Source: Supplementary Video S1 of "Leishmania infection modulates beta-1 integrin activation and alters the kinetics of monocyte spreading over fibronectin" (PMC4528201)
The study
The authors compare human peripheral blood monocytes cultured alone or with the parasite Leishmania amazonensis, and test how the cells interact with connective-matrix proteins such as fibronectin and what integrins do in this.

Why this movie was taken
It is the uninfected control; the text pairs it with a second video of Leishmania-infected monocytes. Monocytes cultured without parasites for 16-18 h were added to a chamber on a glass coverslip coated with human plasma fibronectin, at 37 °C, and filmed live by interference reflection microscopy (63x antiflex objective). There is no stain or fluorescent marker: grey level depends on the distance between the cell membrane and the glass; in general, dark areas are membrane very close to the surface, while bright areas or fringes are membrane further away. Single grey-scale panel. The methods give 1 frame per second for 15 min after cell addition; the file has about 347 distinct frames, and which part of the recording it covers is unsure. No clock or scale bar is visible in the frames supplied.

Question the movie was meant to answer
How does the contact between uninfected monocytes and a fibronectin-coated surface change over time, if at all?

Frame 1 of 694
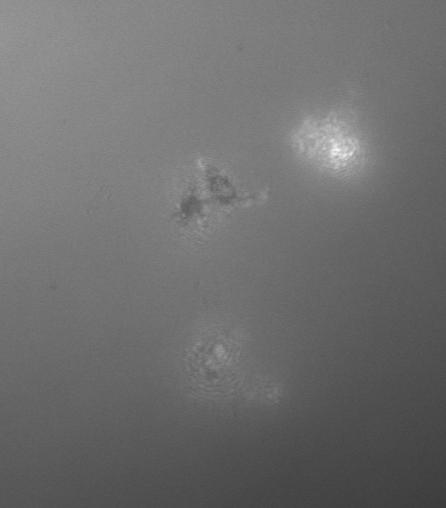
These are human blood monocytes settling onto glass coated with plasma fibronectin, and the movie follows only their undersides, because contrast comes from the gap between membrane and glass. In other work, blood monocytes express the β1 integrins α4β1 and α5β1 and also αVβ3 (PMC5523580), all of which can bind fibronectin. Once activated, such integrins couple through talin and related adaptors to actin, which pushes the membrane outward and draws it down onto the matrix. Adhesion lets a monocyte resist flow, spread and crawl, but crawling also requires contacts to be released. As the parasite-free control, this recording asks how contact evolves without infection.

At the start, the cells are at different stages of attachment. The central monocyte is already anchored, but only over part of its underside: two dark patches, one with a paler middle, mark close contact, while paler, fringed membrane around them is still held off the glass. It also extends a thin process toward its bright neighbour, dark near its base and pale at the tip, so the tip is probably not yet attached. That neighbour shows no dark contact and is probably still rounded above the surface. The lower cell's concentric fringes suggest a curved underside hovering close to the glass, with at most small tentative contacts near its centre.

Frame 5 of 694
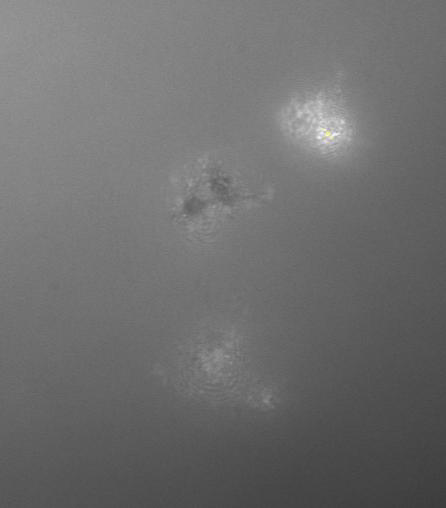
The difference between holding on and merely resting on the matrix now shows. The central monocyte's two close-contact patches stay where they were, as expected if integrins there are bound to fibronectin and linked to actin. The bright neighbour shifts by roughly a third of its width, carrying its thin process along and still showing no dark contact. At the stated frame rate that is too fast for crawling, so it is probably drifting or swinging on a weak tether.

Around the central cell's anchors, the membrane is less settled. The dark link between the patches and the base of the process pale, while fringed membrane becomes visible over a wider area, suggesting that the thinnest contacts are loosening as the main ones hold. In the lower cell the small dark spots near the centre have gone, so any touches there were probably transient. A slight focus change could contribute to this paling.

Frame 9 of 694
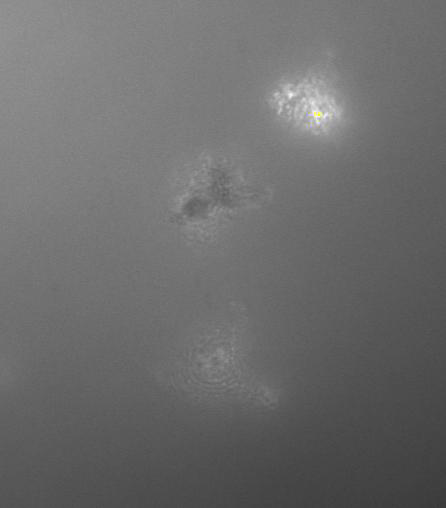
The central monocyte keeps its grip while reshaping the membrane around it. Both close-contact patches hold their places, but the one farther from the process broadens toward the cell margin, and a dark bridge again joins the two. The earlier paling of that link therefore looks like a reversible fluctuation rather than the start of loosening. Actin pushing on the membrane, with integrins binding where it touches fibronectin, could produce this flicker around stable anchors. The process's thin dark line gives way to a broader, fainter zone, perhaps because it flattens or lifts slightly.

The bright neighbour moves again, by roughly a third of its width, with its process in tow and still no dark contact, which strengthens the case for passive drift or a loose tether. In the lower cell, small dark spots return within clearer concentric fringes, so its curved underside is probably bobbing near the glass without firm attachment, although a focus shift could add to this.

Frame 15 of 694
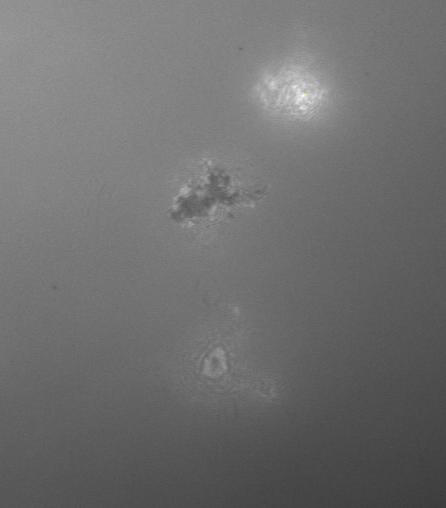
The central monocyte now rests on one nearly continuous, lobed contact: its two dark patches have joined through a broad bridge that darkens step by step, and the patch farther from the process now reaches the cell margin. Short dark streaks also appear along the process, so parts of it probably touch the fibronectin. Newly bound integrins, with actin pressing the membrane between existing anchors, could zip the gap closed. However, specks on the glass and cell edges sharpen at the same time, so the focal plane has probably moved closer to the glass, exaggerating the gain. The earlier paling and fading of the process may therefore have been partly defocus.

The lower cell's fringes give way to a distinct bright ring around a small dark centre, consistent with one low point near the glass, though focus could also reveal it. The bright neighbour moves about another third of its width in the same direction, still without dark contact, so it is more likely drifting freely than swinging on a tether.

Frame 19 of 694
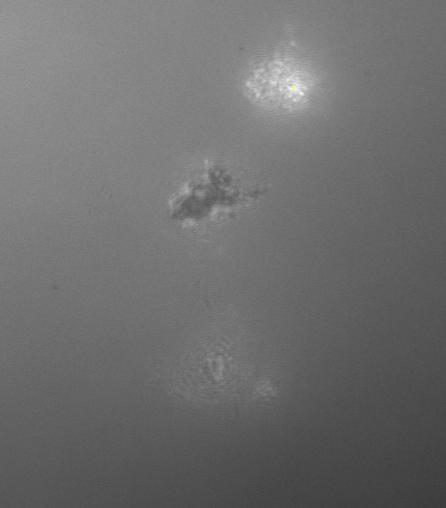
The central monocyte keeps its newly joined contact, which suggests that the bridge between the two original patches is real adhesion. Glass specks blur while the bright neighbour's texture sharpens, so focus has probably shifted away from the glass, yet the dark area stays continuous and reaches the same margin. This eases the earlier worry that focus alone made the gain. Integrin bonds to fibronectin, coupled to actin, probably hold this zone down. Small pale pockets in the lobe nearer the bright neighbour and bright patches along the contact's border mark membrane still held off. The process keeps a dark streak toward its tip, although its link to the main contact looks paler.

The lower cell's bright ring dissolves into broad, faint fringes around a narrow centre, so its low point was not a firm hold, or focus has hidden it. The bright neighbour drifts another quarter of its width, still without dark contact.

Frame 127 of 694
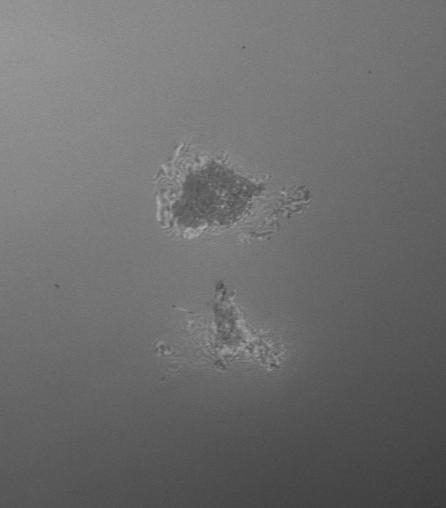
The central monocyte has gone from holding on at a few places to spreading on the fibronectin. Its lobed contact has filled in as one compact dark area, nearly three times as large, and stays broad even when focus softens. Newly engaged integrins, with actin pressing the membrane down between and beyond the old anchors, probably drive this growth. The core keeps its place while the margin opposite the process repeatedly reshapes its pale folds, as a ruffling, still unattached edge would. Beyond the process tip, a thin curved rim appears over ground that had looked empty, becomes a rounded, fringed flap and ends as ragged dark pieces. Membrane was probably pushed out above the glass there and has begun to bind.

The lower cell, earlier only hovering, extends a pale flap toward the central cell and plants a small dark foot there. Contact under its body follows near frame 70, fades, then re-forms and grows toward the foot, becoming long and narrow, so attachment there is still being remodelled. The bright neighbour drifts steadily out of the field by about frame 60, never showing dark contact, so it was carried past rather than held.

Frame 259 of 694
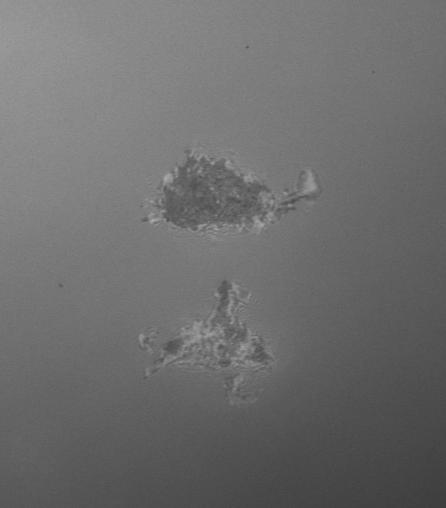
Both monocytes keep gaining hold on the fibronectin, but in different layouts. The central cell's contact has grown by about half and now fills most of its footprint, replacing much of the broad folded margin with a scalloped edge of short spikes and small pale beads. Continued integrin binding behind actin protrusion would explain this. From about frame 200 a bright, fringed flap swells at the broad end and then draws back without leaving contact where it reached, so not every protrusion is converted. The outlying patch beyond the process has been reorganised into dark parallel streaks running out from the main contact, probably adhesions along a process. In the last few frames a smooth pale flap swells from its tip, still off the glass: either a lamellipodium or, given its speed, a bleb.

The lower cell now stands on separate dark contacts in three arms, with paler, raised membrane bridging them. Thin fringed lobes emerge beside the upper arm, near one lateral arm and from the opposite side of the body, so it is probing several directions without a clear front.

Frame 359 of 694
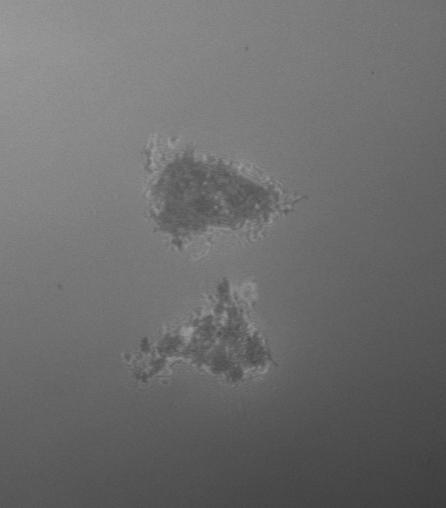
Both monocytes are consolidating their hold on the fibronectin while short-lived protrusions test the ground around them. The lower cell changes most, with its close contact roughly doubling: its separate contacts have spread toward one another, leaving only scattered pale gaps where raised membrane had bridged its arms. The upper arm's tip stays in place while its base first fades and then broadens, suggesting that this anchor holds as actin and newly bound integrins fill in behind it. The lobe opposite that arm swells into a fringed flap nearly as broad as the body, then draws back by about frame 310, leaving no contact at its far edge. The lateral arm has lengthened, and its smooth, fringed end lobe gives way to small dark spots, probably new adhesions forming as the lobe settles, although some of it may have retracted.

The central cell's contact grows by about a quarter, widening away from the process and tapering toward it. Large fringed flaps come and go at its broad end. The pale flap at the other end is gone and the process is reduced to a thin spike, so neither end became a stable front. New fringed lobes at the broad end and facing the lower cell leave no single direction of advance.

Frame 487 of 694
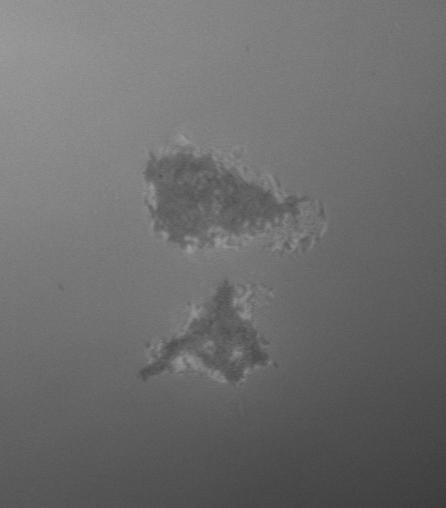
Both monocytes are turning tentative contacts into continuous adhesion, although the largest protrusion of this interval fails to bind. Near frame 381 a thin curved rim appears in the gap between the cells, bounding a fringed sheet that spans from the lower cell's upper arm to the central cell's margin. It thickens, breaks up and by about frame 425 has shrunk to fine spikes around that arm, so it probably belonged to the lower cell. It leaves no lasting dark contact between the two cells.

In the lower cell, the separate contacts have merged into a nearly unbroken three-cornered footprint, with small pale gaps near its base. The lateral arm's scattered spots have become one narrow dark bar, while its outermost spots are gone, so adhesion there has been both joined up and trimmed. Inward-curving margins between the corners suggest actomyosin tension pulling against anchored tips, although this is a guess from shape.

The central cell's close contact now reaches the corner of the broad end where a fringed lobe had hovered. At the tapered end, the thin spike gives way to a thicker dark neck beneath a thin, arc-edged fan that edges forward, then largely stalls, mostly off the glass; it is probably an actin-driven lamellipodium. With contact gained at both ends, the cell is still spreading rather than clearly crawling.

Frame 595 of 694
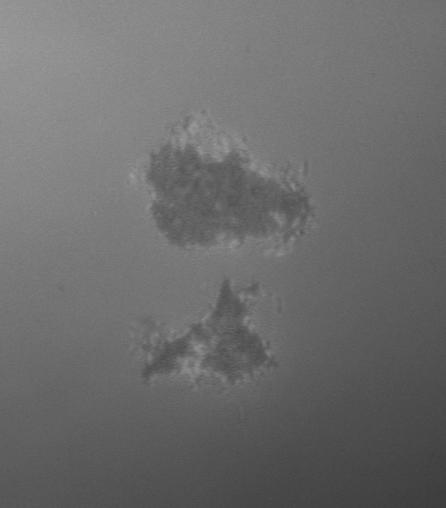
Both monocytes are still converting probing membrane into close contact, but the lower cell shows that this adhesion can also be undone. The central cell's contact grows by about a quarter. Its narrow neck has broadened into a blunt contact that occupies much of the ground beneath the former fan; the fan first breaks into beads and dark spots, swells again near frame 550, then draws back. This lamellipodium therefore probably became a site of integrin binding. A new lobe spreads from the side facing away from the lower cell, beginning as a thin rim that stands clear of the margin, and is still mostly off the glass.

In the lower cell, the lobe beside the upper arm has left a small dark foothold. A fringed flap spreads beneath the concave base and retreats, a thin process beside it comes and goes, and a pale lobe swells quickly beside the lateral arm, then becomes faint and mottled, so it may be settling or collapsing. Late in the interval, a pale gap widens between that arm and the body while the arm's tip holds, suggesting local detachment between anchors, perhaps under actomyosin tension. The gap already shows in sharp focus a few frames before the end, so the final blur does not create it.

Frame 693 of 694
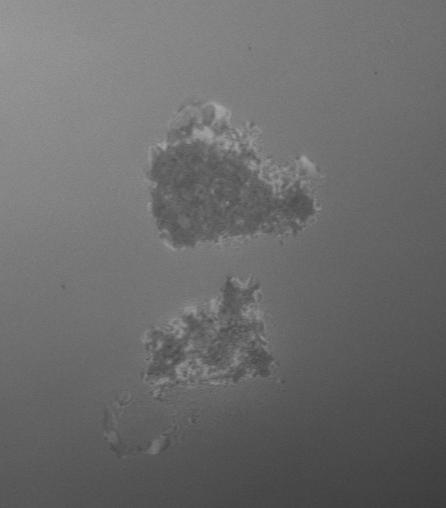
The two monocytes end with different kinds of hold on the fibronectin. The central cell keeps its broad contact, with a denser dark knob at the tapered end, so integrin-based adhesion there has probably consolidated. Pale pockets open inside this contact near the neck around frame 660 and have mostly closed by frame 685, so even a settled zone can lift and re-bind. A small lobe facing the lower cell disappears late without leaving contact, while the opposite side, where the lobe's tip had set down short dark spikes, swells into a rounded, fringed lobe still mostly off the glass.

The lower cell's foothold has merged with the upper arm into a blunt, two-horned contact. The gap by the lateral arm first opens until the arm's contact is nearly an island, then fills with mottled contact as the body becomes patchier. Total contact changes little, so it is redistributed rather than gained. A large fringed flap spreads from the arm and base between about frames 620 and 655, then withdraws. Near frame 677 a thin arc appears beyond the base and grows into a partial loop. Earlier rims of this kind led into flaps, so it is probably a flap's edge, though its link to the cell is unclear. Neither cell has clearly crawled away.

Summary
Monocytes probably hold fibronectin through integrins linked to actin: protruding membrane touches the matrix, binds and becomes close contact, or fails and withdraws. Times are in frame numbers; with 347 distinct images at the stated 1 per second, the file would span about 6 minutes.

At frame 1 the central monocyte held by two patches, joined by frame 15. By frame 127 its contact was nearly three times larger and compact, and the lower cell had gone from hovering to anchored, first by a foot and then under its body. The bright neighbour drifted without dark contact and left the field near frame 60. After this early phase the central contact kept growing at a fairly steady rate, to roughly ten times its frame-15 area by frame 693. The lower cell's separate arms merged into a three-cornered footprint by frame 487, then became patchy with little net loss. Both cells repeatedly threw out thin fringed flaps, one of them spanning the gap between the cells near frame 400; many withdrew without leaving contact. Neither cell clearly crawled.

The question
For these two cells, contact with fibronectin clearly changes: it grows from small patches, or none, into broad adhesion. Frames 1, 15, 127 and 487 show this for the central cell, and frames 15, 127 and 487 for the lower one. The central cell's contact largely persists once formed: about 96% of the area held at frame 127 is still held at the end. The lower cell turns its contact over: only about half of what it held at frame 487 remains.

As an answer for uninfected monocytes generally, the movie is partial. It follows few cells, timing is unsure and focus shifts. It alone cannot show that integrins are responsible or how infection alters adhesion. In the paired infected video, one cell's contact grows and then falls to about a quarter of its peak or less, which fits reports that *Leishmania* lowers monocyte adhesion to fibronectin by impairing integrin regulation (PMC4143564), but one cell does not prove it.

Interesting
1. One stretch of the central cell's margin attaches abruptly. In the kymograph a pale, raised band persists for over 100 frames, then turns dark near frame 240. Yet total contact shows no jump then, so this is local zipping within steady growth. Raised membrane may need a local threshold of integrin activation or actin pushing. I am fairly sure of the step, unsure of the cause. Film IRM with TIRF of labelled talin and actin, with and without β1-blocking antibody.

2. The two neighbours differ in turnover: the central cell keeps nearly all its contact, the lower one replaces about half after frame 487. The lower cell's adhesions may be under more myosin tension, or it may simply be at an earlier stage. Confidence in the difference is good, in the cause low. Repeat on many cells with focus lock and blebbistatin.

3. Several flaps first show as a thin curved rim standing clear of the cell: beyond the process near frame 70, between the cells near 381, at the broad end near 533, and beyond the lower cell's base near 677. The simplest reading is a thin sheet whose edge alone gives contrast at first; a bleb is possible. Confidence is moderate. A membrane dye and actin reporter would show whether the sheet is continuous with the cell and filled with actin.

